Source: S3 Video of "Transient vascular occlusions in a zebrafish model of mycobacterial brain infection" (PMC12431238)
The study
The authors inject Mycobacterium marinum, a fish pathogen related to the tuberculosis bacterium, into the caudal vein of transparent zebrafish larvae 3 days after fertilization, then image the living, anaesthetised, agarose-embedded larvae to study brain blood vessels early in infection.

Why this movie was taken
It is the infected-vessel member of a set of three fast recordings; the others show an uninfected vessel in a PBS-injected larva and an uninfected vessel in an infected larva. Single panel, flk1:GFP;gata1a:DsRed larva: green, vascular endothelial cells (vessel wall); red, red blood cells; blue, M. marinum. Resonant-scanning confocal, 83.3 frames per second, about 10 s in total according to the methods. The printed clock runs to 0:14:08, which does not fit this rate; it probably counts each frame as one second, so do not read it as real time. The scale bar label is small, probably 10 µm. The larva's age at imaging is not stated for this movie.

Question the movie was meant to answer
How do red blood cells behave over seconds in a brain vessel that contains bacteria?

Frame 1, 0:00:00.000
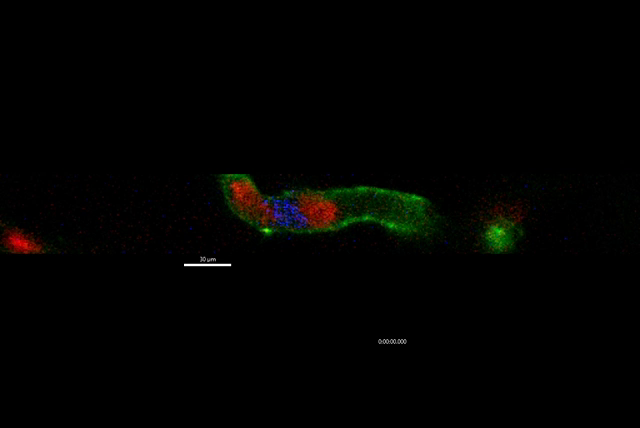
A brain capillary in the larva carries blood through a tube of endothelial cells, outlined here by flk1:GFP. Zebrafish red blood cells are nucleated ovals, marked by gata1a:DsRed, and in small vessels they normally pass almost in single file, pushed along by each heartbeat. The movie asks whether that traffic persists where *M. marinum* occupies the vessel.

At this moment the bacteria sit as a clump inside the lumen, spanning much of its width, with a red cell pressed close on either side: one in the bend, the other in the straighter stretch. Beyond the second cell the lumen holds no labelled red cells, so it probably contains plasma or unlabelled cells. The red cells nearly fill the tube, which fits a capillary about 8 µm wide if the bar is 10 µm. With so little room to spare, a clump this size could plausibly obstruct flow. The bacteria may be free or inside a phagocyte; phagocytes are unlabelled, so the frame cannot say.

The endothelial outline looks largely continuous around the clump, with no obvious break. Another red cell at the field's edge and an endothelial profile beyond the capillary's far end probably belong to neighbouring vessels. One frame cannot show whether the cells flanking the bacteria are stuck or moving.

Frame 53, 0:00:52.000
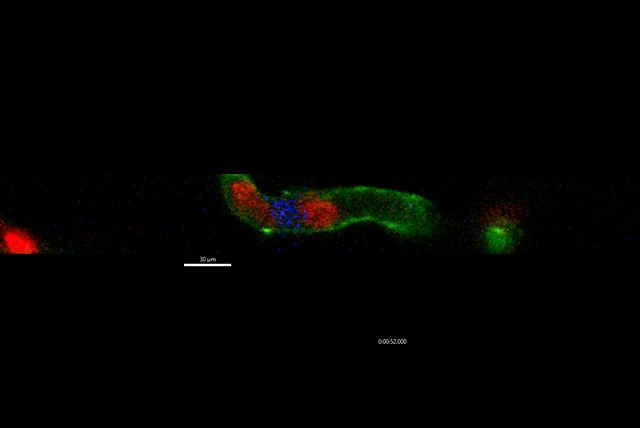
Blood has stalled in the infected capillary while red cells keep moving in the neighbouring vessel, so the heart is still driving circulation and the arrest looks local. These 52 frames span only about 0.6 s at the stated rate, probably one or two heartbeats. Over that time the two red cells and the *M. marinum* between them hold their positions against the wall, and no labelled cell enters the stretch beyond. That answers the first note's open question for now: the flanking cells are stationary on this timescale.

At the field's edge, one DsRed-labelled red cell leaves within about 0.2 s and the spot stays empty for about 0.25 s. Then a dimmer, elongated cell arrives from the upstream side, followed closely by a bright one. These are successive cells travelling one way, not one cell moving back and forth.

The clump and red cells probably plug the lumen together, with flow diverted through connected vessels. Adhesion to endothelium, or a blockage or lack of pressure difference outside the field, could also hold them still.

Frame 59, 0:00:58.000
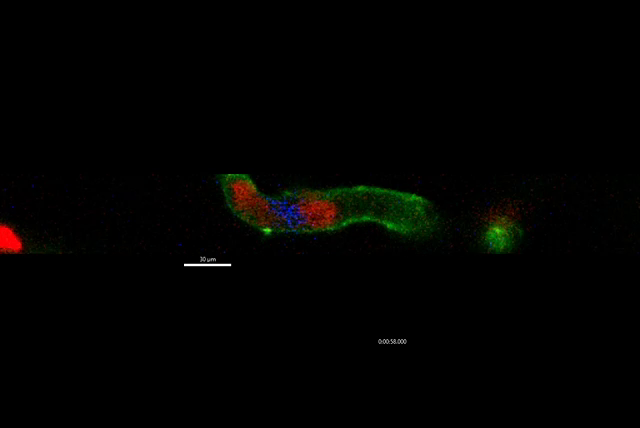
Flow continues in the neighbouring vessel while the infected capillary stays arrested. At the field's edge, one DsRed-labelled red cell glides steadily out of view, moving in one direction without pausing or reversing. It covers roughly 3 µm in about 0.07 s, or some 45 µm/s if the bar is 10 µm and the stated frame rate holds. This interval is only a fraction of a heartbeat, so the smooth drift probably samples one phase of the pulse and need not be the vessel's mean speed. It is the bright cell that came in from upstream just before, now on its way out, as expected of a succession of passing cells.

Over the same interval, the *M. marinum* clump and the red cells on either side show no displacement beyond noise. A 3 µm shift there would be obvious, so the two vessels really do differ, although the stillness does not separate a plug from adhesion or a lack of driving pressure.

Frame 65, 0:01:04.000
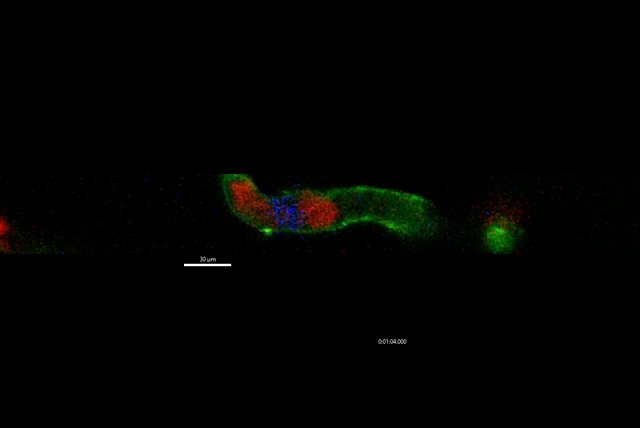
The neighbouring vessel carries its red cell almost out of view, still in the same direction and without a pause or reversal, while the infected capillary stays stalled. The cell's trailing edge recedes about 3 µm in roughly 0.07 s, again near 45 µm/s under the same scale and timing assumptions. Counting its approach from upstream, this cell has now travelled one way for about 0.25 s, probably more than half a heartbeat, so neither rapid jitter nor a to-and-fro motion within each pulse fits. The faint, patchy DsRed left at the edge is probably the cell's tapering tail leaving the focal plane.

The *M. marinum* clump and its two flanking red cells keep their places and shapes. Beyond the capillary's far end, the weak DsRed haze beside the separate endothelial profile also persists. It may be an out-of-focus red cell that is likewise stationary, so the stall could extend past the visible clump, but the signal is too weak to tell.

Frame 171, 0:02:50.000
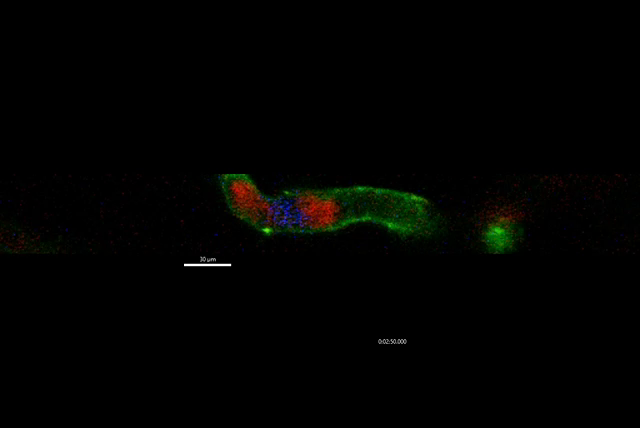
The infected capillary stays arrested for roughly another 1.3 s at the stated rate, probably several heartbeats. The *M. marinum* clump and both flanking red cells do not visibly advance or rock with the pulse, and no labelled cell enters the open lumen beyond. The two red cells creep by only about 0.1 µm, away from the bend, while the endothelial wall stays put; that is next to nothing beside the tens of micrometres per second next door. A merely loose blockage would probably shift more with each beat, so this favours cells that are wedged or adherent, or a segment with almost no pressure difference across it.

In the neighbouring vessel, the bright red cell is gone within about 0.05 s and neither it nor any other in-focus cell appears for the rest of the interval, so the cell did not swing back and the gap in traffic is real. Weak DsRed persists there, probably out-of-focus red cells or background around that vessel. A faint DsRed haze late at the opposite side of the field may be out-of-focus blood elsewhere, but is too weak to show flow.

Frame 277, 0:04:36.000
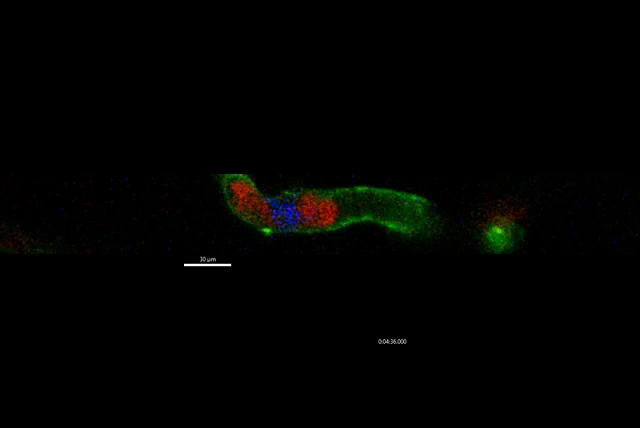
Blood still moves around the infected capillary but not through it. In the neighbouring vessel, one DsRed-labelled red cell ends an empty spell of about 1.9 s at the stated rate. It enters from the upstream side, crosses at about 50 µm/s under the same scale assumption and leaves by the usual exit within about 0.2 s, which fits sparse one-way traffic. On the opposite side, the DsRed haze I had called too weak to show flow brightens and sweeps right across the strip within about 0.3 s, so it marks out-of-focus red cells passing through another vessel.

The *M. marinum* clump and its two flanking red cells keep their places, about 3.3 s into the recording, and the lumen beyond still receives no labelled cell. The red cell in the straighter stretch now rocks very slightly, by roughly 0.05 µm either way about 2.5 times a second. That rhythm is plausible for an anaesthetised larva's heartbeat, so the pulse probably reaches the plug but barely moves it. Since circulation persists nearby, a pause of the heart cannot explain the arrest; wedging, adhesion or a small pressure difference across this segment remain possible.

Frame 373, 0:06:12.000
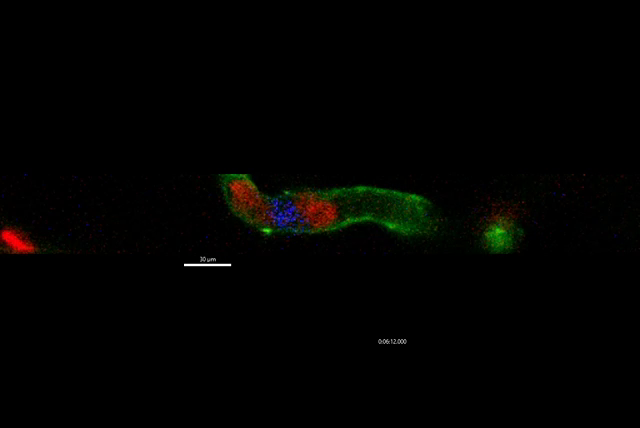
The plug in the infected capillary yields a little: late in this interval the *M. marinum* clump and both flanking red cells slip together toward the bend by roughly 0.2 µm over about half a second, while the endothelial wall beside them stays fixed. A column that slides as one piece is not rigidly fixed to the wall, so a small change in pressure across the segment may have overcome friction or weak adhesion. At this pace, some hundred times slower than the flow next door, the red cells are still effectively arrested, and none enters the lumen beyond.

The neighbouring vessel receives its next red cell after nearly 1.5 s without one at the stated rate, so perfusion around the capillary is sparse and intermittent. The new cell gathers dimly on the upstream side, comes into focus and is already moving toward the usual exit.

This cell is slender and lies along its vessel's course, as a flattened oval red cell would look edge-on in flow. The two red cells beside the clump are broader, fill their lumen and give weaker DsRed signal. They may be compacted, seen from another angle, or simply carry less DsRed.

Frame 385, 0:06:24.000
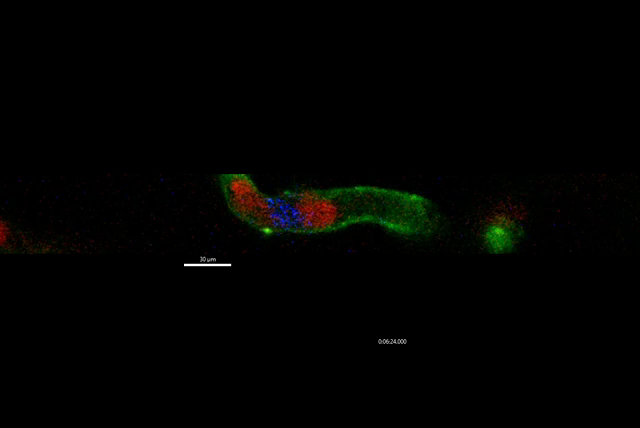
The neighbouring vessel is still perfused in the same direction as before, while no red cell passes the infected capillary. The slender red cell slides out of the field without pausing or reversing, following the path of the earlier ones. Its trailing end recedes about 6 µm in roughly 0.14 s, or some 40 µm/s under the same scale and timing assumptions. Cells about 4 s apart therefore leave the same way at similar speed, as one-way, intermittent flow should give. These departures may still sample a similar phase of the pulse. The cell is about 8 µm long if the bar is 10 µm, a plausible red cell size that supports that reading of the label.

The *M. marinum* clump and its flanking red cells do not follow this movement. Their small slip toward the bend runs out at about this time, leaving the column some 0.2 µm from where it started. The column comes to rest while a cell is still moving at full speed next door, so the two vessels are not simply driven in step.

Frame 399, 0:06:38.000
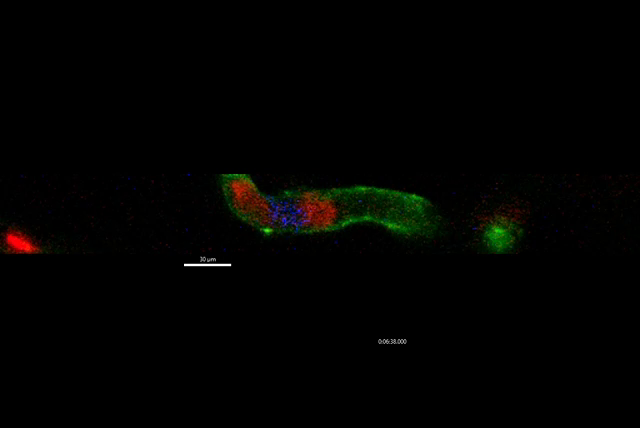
The neighbouring vessel sends through a second red cell almost directly behind the first. The earlier cell slips out of the field. Then DsRed gathers on the upstream side, sharpens into a slender oval and moves along the same path toward the same exit, all within about 0.17 s at the stated rate. A returning cell would have re-entered from the exit, so this again shows one-way flow of successive cells. The cell brightens as it advances, so it probably climbs into the focal plane along a sloping vessel, and its in-plane travel would understate its speed. Calling this traffic sparse was too simple: cells can follow within a fraction of a second or after long gaps.

The *M. marinum* clump and its two flanking red cells stay where the small slip left them, and the lumen beyond receives no labelled cell. Closely spaced arrivals next door thus coincide with no movement in the infected capillary, leaving the cause of its arrest unresolved.

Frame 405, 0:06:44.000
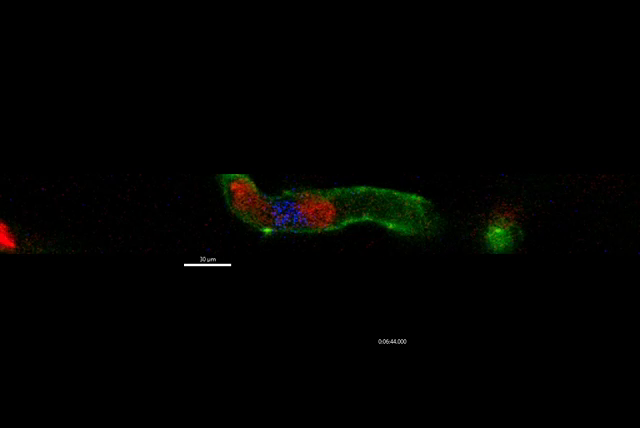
The neighbouring vessel pushes its second red cell out along the same one-way path, now faster than the earlier departures. The cell's DsRed first fills out as more of it comes into focus, then its trailing end recedes about 3.5 µm in roughly 0.05 s. That is near 70 µm/s along the image, against 40–45 µm/s before, under the same scale and timing assumptions. A heart-driven pulse would make cells speed up and slow down like this, so the vessel is probably sampled at a different phase of the beat. The cell tilting through the focal plane could account for part of the difference.

The *M. marinum* clump and the red cells on either side do not shift visibly during this faster flow. The interval is too short to follow a full pulse, but the infected segment shows no lasting response to the change in flow next door, which fits tight wedging, yielding adhesion or a small pressure difference across it.

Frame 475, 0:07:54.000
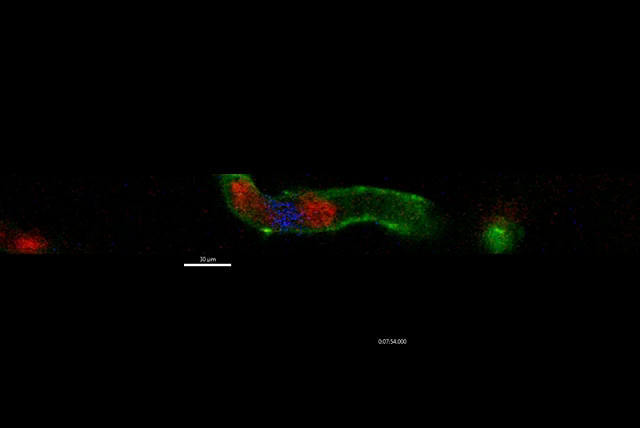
The neighbouring vessel keeps receiving red cells at uneven intervals while no red cell passes the infected capillary. A third, dimmer and blunter cell follows the last departure within less than 0.1 s at the stated rate and leaves by the same exit at about 40 µm/s under the same scale and timing assumptions, so it is a new cell and not the previous one stepping back.

The vessel then holds no in-focus red cell for about 0.4 s, roughly one heartbeat, before two more cells arrive in quick succession. The first is fairly dim and slender and crosses to the exit in about 0.1 s; the second gathers on the upstream side before the first has fully gone. Single-file cells therefore come in small groups separated by plasma.

The *M. marinum* clump and both flanking red cells stay where they were after the earlier slip, with only a minute rocking of the cell in the straighter stretch, less than 0.1 µm either way at about 2.5 times a second. No labelled cell enters the lumen beyond. The pulse probably reaches this cell, yet a lull and renewed traffic next door leave the stall unchanged, without identifying its cause.

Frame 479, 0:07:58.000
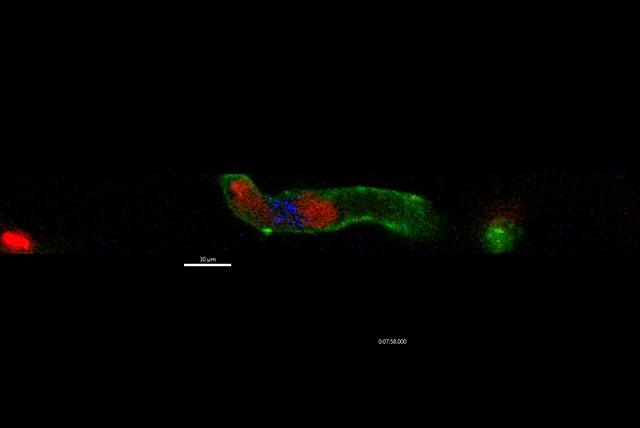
The neighbouring vessel carries its newest red cell toward the exit, so the arrival seen at the end of the last interval becomes a clear one-way passage. Its DsRed signal strengthens and sharpens into a slender oval while the cell advances about 2.5–3 µm in roughly 0.05 s. That is near 50–60 µm/s under the same scale and timing assumptions, within the range of earlier cells. Brightening together with forward motion again fits a cell rising into focus along a sloping vessel. Ahead of it, a weak DsRed patch at the exit fades as the tail of the preceding cell leaves.

The *M. marinum* clump and its flanking red cells show no displacement beyond noise, so the infected capillary remains arrested beside active flow, for reasons still unresolved.

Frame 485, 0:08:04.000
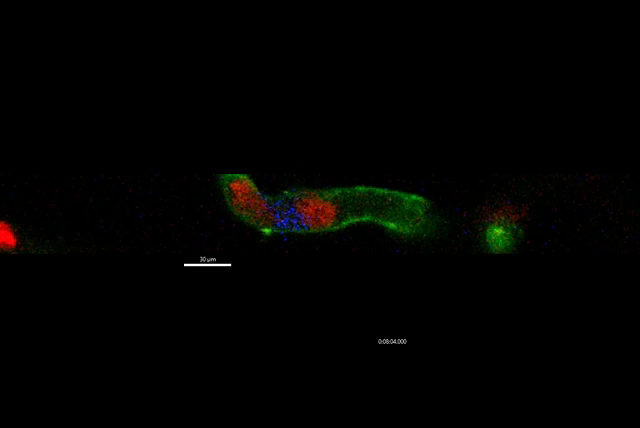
The neighbouring vessel carries its newest red cell partly out of view, completing the one-way passage that began with its arrival upstream. The cell's trailing end recedes about 3.3 µm in roughly 0.07 s, in nearly equal steps without a pause or reversal. That is near 45 µm/s under the same scale and timing assumptions, against 50–60 µm/s just before. The difference may be a gentle slowing within the heartbeat, but it is close to the measurement error.

The slender oval looks steeper and broader as it leaves, so the cell is probably tilting or following a bend in its vessel. Faint flk1:GFP along the path behind it probably comes from that vessel's endothelium, mostly out of focus, and no second cell follows closely this time.

The *M. marinum* clump and both flanking red cells do not move, and the lumen beyond still receives no labelled cell. Apart from the earlier slip of about 0.2 µm, the column has made no headway in about 5.8 s. The arrest remains local and unexplained.

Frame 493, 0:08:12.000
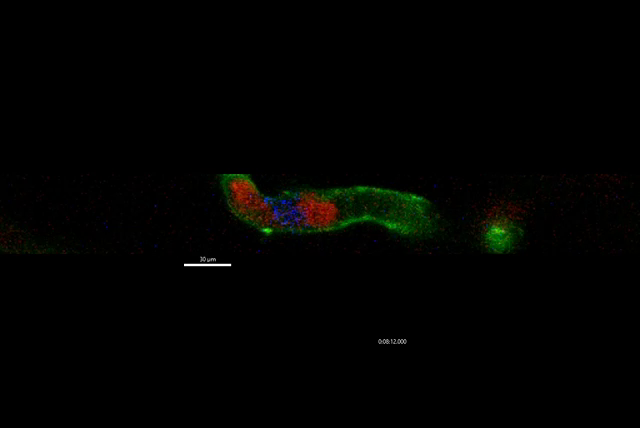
The neighbouring vessel clears its red cell completely, finishing a one-way passage with no pause or return. The cell's trailing end recedes a further 2 µm or so in roughly 0.05 s, and the cell is gone by about 0.1 s. That is near 40 µm/s under the same scale and timing assumptions, so the gentle slowing suggested earlier remains possible but within measurement error. The last visible DsRed is much weaker, as expected when a cell's tapered tail passes or it leaves the focal plane. A faint DsRed and flk1:GFP haze remains where it left, probably out-of-focus blood and vessel wall, and no follower comes into focus, so a gap in traffic has opened.

The *M. marinum* clump and its flanking red cells show no displacement beyond noise, and have now rested in this position for about 1.3 s since their small slip ended. No labelled cell enters the lumen beyond. The infected capillary stays arrested as a cell passes next door, which still does not separate wedging, adhesion and a low pressure difference.

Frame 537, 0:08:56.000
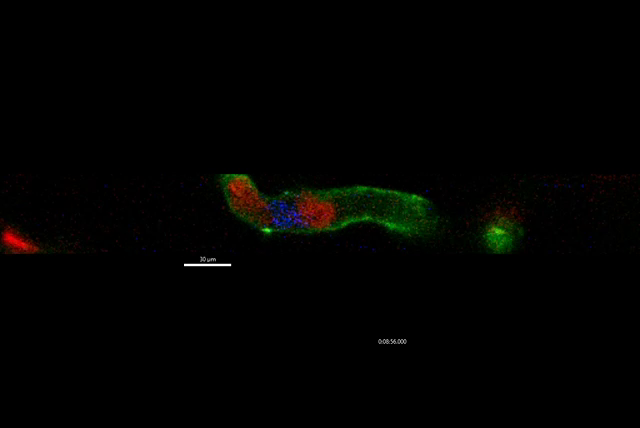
The arrested column in the infected capillary starts to slip again. Over about half a second at the stated rate, both flanking red cells move roughly 0.25 µm toward the bend and the *M. marinum* clump drifts the same way, while the endothelial wall stays fixed. The shape of the column is largely kept, so it slides as one piece. It begins before the next red cell reaches the neighbouring vessel, so that cell's passage did not trigger it; a slow change in pressure across the segment is a possible cause. No labelled cell enters the lumen beyond, and plasma is unlabelled, so slow seepage past the clump would go unseen.

The neighbouring vessel goes without an in-focus red cell for nearly half a second, then receives a new one. Weak DsRed first rises on the upstream side, and within about 0.1 s a bright, slender oval is moving along the established path at some 50 µm/s under the same scale assumption. The lull lasts about one heartbeat, so it probably reflects uneven spacing of red cells, with plasma passing between them, more than a stop in flow.

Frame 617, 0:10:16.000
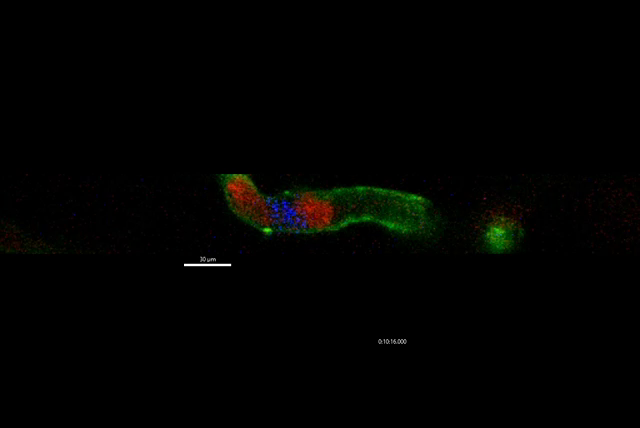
The infected capillary's plug keeps edging toward the bend, by a further 0.1–0.2 µm over about 1 s at the stated rate and ever more slowly, so the slip is dying away. No labelled cell enters the lumen it leaves behind.

The neighbouring vessel passes its slender red cell and then one more, before a lull of more than half a second. The second cell enters upstream less than 0.1 s after the first has gone and leaves by the same exit at 55–60 µm/s under the same scale assumption. It is broad and rounded, about 4.5 µm across against 2.5–3 µm for the slender ones, as expected if flattened oval red cells turn as they flow. The breadth of the cells beside the *M. marinum* clump therefore need not mean compaction. Their weaker DsRed is not distinctive either, since some passing cells here have been equally dim; focus or DsRed content could explain it.

A weak DsRed haze on the opposite side drifts across the field at roughly 15 µm/s, several times slower than the quick sweep seen there earlier. Red cells in that out-of-focus vessel have probably slowed, so local flow may be changing.

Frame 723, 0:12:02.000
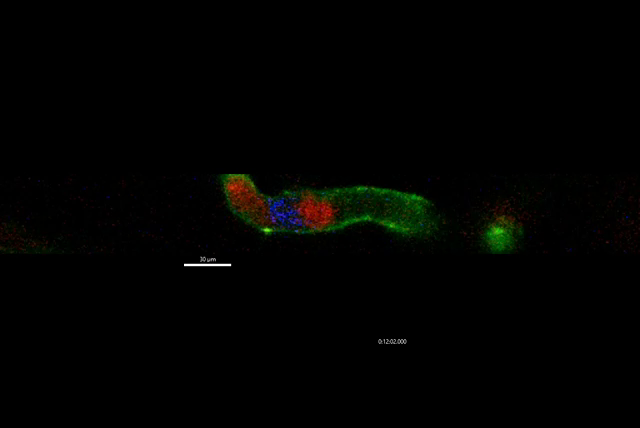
The infected capillary's red cells have come almost to rest again, while the neighbouring vessel receives no in-focus red cell for about 1.3 s at the stated rate. Cells there take about 0.2 s to cross and none is seen, so this is a real gap in red cell traffic lasting several heartbeats. Plasma is unlabelled and may still flow. The opposite, out-of-focus vessel keeps a diffuse, slow-moving DsRed haze, so red cell traffic around the plug is probably weaker now than before.

The *M. marinum* clump keeps its outline and contacts. With the two slips added together, the column now lies about 0.6 µm nearer the bend than at the start, far less than one red cell length in 8.7 s. Its internal speckle changes from moment to moment, but this is probably detector noise: *M. marinum* is non-motile, and the speckles follow no consistent path.

The flanking red cells do not clearly dim, which speaks against bleaching. The DsRed in the bend is about 12 µm long if the bar is 10 µm, and weaker toward the clump, so it could be two packed cells instead of one. No labelled cell enters the lumen beyond.

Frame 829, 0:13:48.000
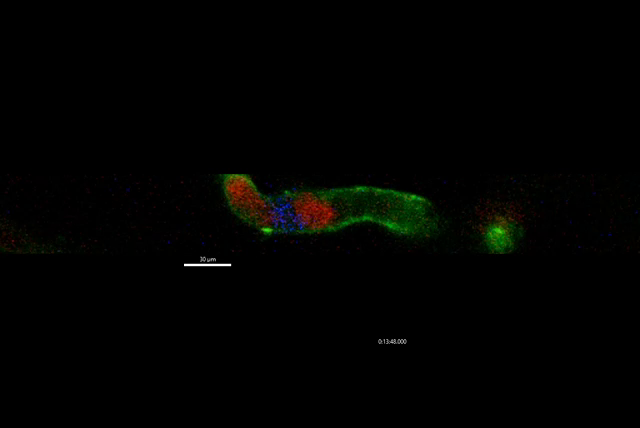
The red cells in the infected capillary stay effectively arrested almost to the end of the recording, while the neighbouring vessel regains a red cell after a gap of about 2.8 s at the stated rate. That cell enters from upstream, crosses at about 50 µm/s under the same scale assumption and leaves by the usual exit within about 0.2 s. It travels as fast as earlier cells, so the gap probably meant fewer red cells entering this branch, not a lasting stop in its flow.

The *M. marinum* clump and its flanking red cells creep less than 0.1 µm further toward the bend, and no labelled cell has entered the lumen beyond. The faint DsRed haze in the opposite, out-of-focus vessel fades away.

Over about 9.9 s, probably some twenty-five heartbeats, red cells beside these bacteria neither pass them nor travel as much as 1 µm. They slip in small steps and rock barely detectably. A plug that yields slightly is plausible, but this movie cannot separate wedging, yielding adhesion and a low driving pressure, or show that the bacteria caused the arrest.

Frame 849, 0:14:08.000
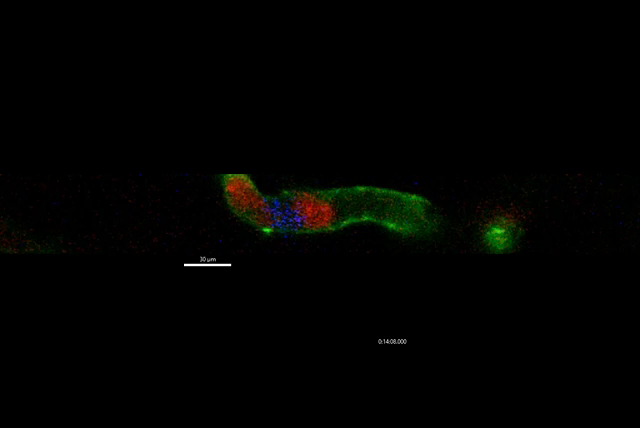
The infected capillary ends the recording still blocked to red cells, with the same red cells and *M. marinum* pressed together after 10.2 s or so. Over this last 0.24 s, the clump's outline, its contacts with the flanking red cells and the endothelial wall around it do not shift. The column's two slips have left it about 0.65 µm nearer the bend than at the start, so the arrest is nearly but not perfectly rigid. The speckle where bacteria meet red cells flickers without direction, as detector noise would.

The neighbouring vessel has no in-focus red cell throughout. A cell takes roughly 0.2 s to cross at the earlier speeds and would have been seen, so this is a real gap between cells. It is shorter than a typical heartbeat and need not mean flow has stopped.

The arrest thus persists through both traffic and lulls next door. Whether bacteria cause it depends on the uninfected-vessel recordings, and even those would not separate wedging, adhesion and low driving pressure.

